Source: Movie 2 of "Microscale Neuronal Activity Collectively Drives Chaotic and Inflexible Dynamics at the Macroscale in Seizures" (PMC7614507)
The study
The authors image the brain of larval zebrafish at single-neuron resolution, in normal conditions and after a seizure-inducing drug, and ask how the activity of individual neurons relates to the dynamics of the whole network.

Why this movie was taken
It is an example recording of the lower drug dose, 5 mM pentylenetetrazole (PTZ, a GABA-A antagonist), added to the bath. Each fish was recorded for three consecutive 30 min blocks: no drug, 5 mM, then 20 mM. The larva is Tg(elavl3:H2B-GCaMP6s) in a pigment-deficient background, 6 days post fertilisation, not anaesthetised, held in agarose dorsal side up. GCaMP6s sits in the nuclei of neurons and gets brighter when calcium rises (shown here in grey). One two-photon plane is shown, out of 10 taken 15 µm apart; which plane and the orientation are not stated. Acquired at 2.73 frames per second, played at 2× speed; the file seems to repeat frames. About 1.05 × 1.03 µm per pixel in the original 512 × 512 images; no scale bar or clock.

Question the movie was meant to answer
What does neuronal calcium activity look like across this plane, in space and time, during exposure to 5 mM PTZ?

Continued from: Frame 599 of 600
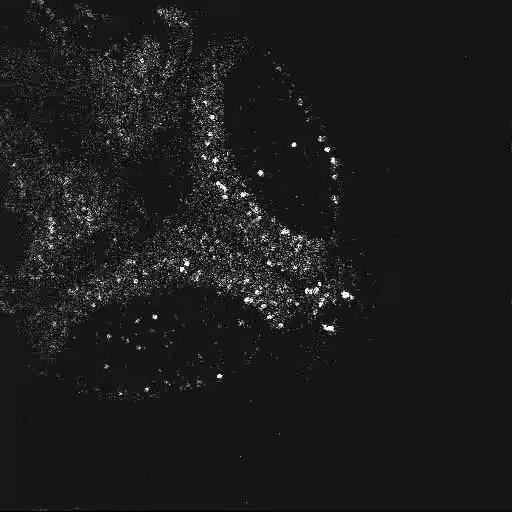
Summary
Tectal neurons excite one another and share input, while GABA-A inhibition limits how far activity spreads. In this movie, 5 mM PTZ, which weakens that inhibition, coexists with activity that comes in compact, brief groups in the probable midbrain. Times assume 2.73 frames/s with no gaps; no two decoded frames repeat.

A group in one tectum's hindbrain-side band fires at the start and subsides by ~8 s (frame 21); surface cells then dim slowly, probably from drift or bleaching. From ~48 s (131) compact patches fire in turn, mostly at the forebrain ends of the two tecta, sometimes together (~63 s, 173; ~86 s, 235), often alone (~90 s, 248). From ~115 s (317) rises come on a raised baseline, now about one and a half times the early one in these bands. At ~166 s (454) probable cerebellar or tegmental neurons on both sides begin a rise that doubles their signal by ~168 s (459) and clears over about ten seconds; the larva jerks midway (457). The bright-rimmed tectum fires at ~171 s (468), the rimless one at ~179 s (490), and turn-taking continues to ~219 s.

Residual inhibition and adaptation probably end each episode.

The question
Largely answered for this plane. In space, a minority of nuclei stand out at any time, and shared rises stay within patches of one or both tecta, or within the hindbrain-side tissue. In time, patches rise in about a second and fade in a few, as expected for nuclear GCaMP6s (decay ~2 s, PMC7694941), while some single cells switch on for tens of seconds. No plane-wide discharge appears. The jerk blurs essentially one frame; the hindbrain-side rise begins before it and outlasts it, so it is mostly calcium.

The drug-free movie, apparently the same larva and plane, has forebrain-side tectal rises of similar size (up to 1.6–2.0-fold) at about 2.3–2.5 per minute, against 2.2–4.4 in the second half here, so their occurrence is not a PTZ signature. Its baseline stays flat and its hindbrain-side tissue never exceeds 1.3-fold. In the 20 mM movie that tissue doubles about every 7 s, with the tectum rising too. The 5 mM state therefore lies between them. In other PTZ work, synchrony before a generalized seizure also grows only locally (PMC6707163). One short clip per dose, one plane and different display scaling leave the size of PTZ's effect and whole-brain synchrony open.

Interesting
1. The hindbrain-side burst at 454–459 resembles, in size and two-sidedness, one of the recurring events at 20 mM. It could be an isolated seizure-like burst or ordinary swim-related input, which reaches many cerebellar granule cells in other work (PMC6374073). That it happened is nearly certain; which it was is not. Tail or muscle recording, and drug-free bouts in the same fish, would separate these.

2. Two periventricular neurons about 135 µm apart in the bright-rimmed tectum switch on and off together three times, for roughly 15, 30 and 65 s (correlation 0.94 over the movie, far above nearly all other pairs). They may share a slow input or be coupled. Confidence in the pairing is high, in the cause low. Paired recording or ablation of one would test it.

3. The forebrain-side tectal baseline climbs mostly before the twitch, from ~115 s. PTZ may be raising background firing as it takes hold, or a slow change of depth may contribute, since rim and neuropil cells gain a little too. Confidence is moderate. A calcium-independent nuclear marker and the full 30 min block would decide it.

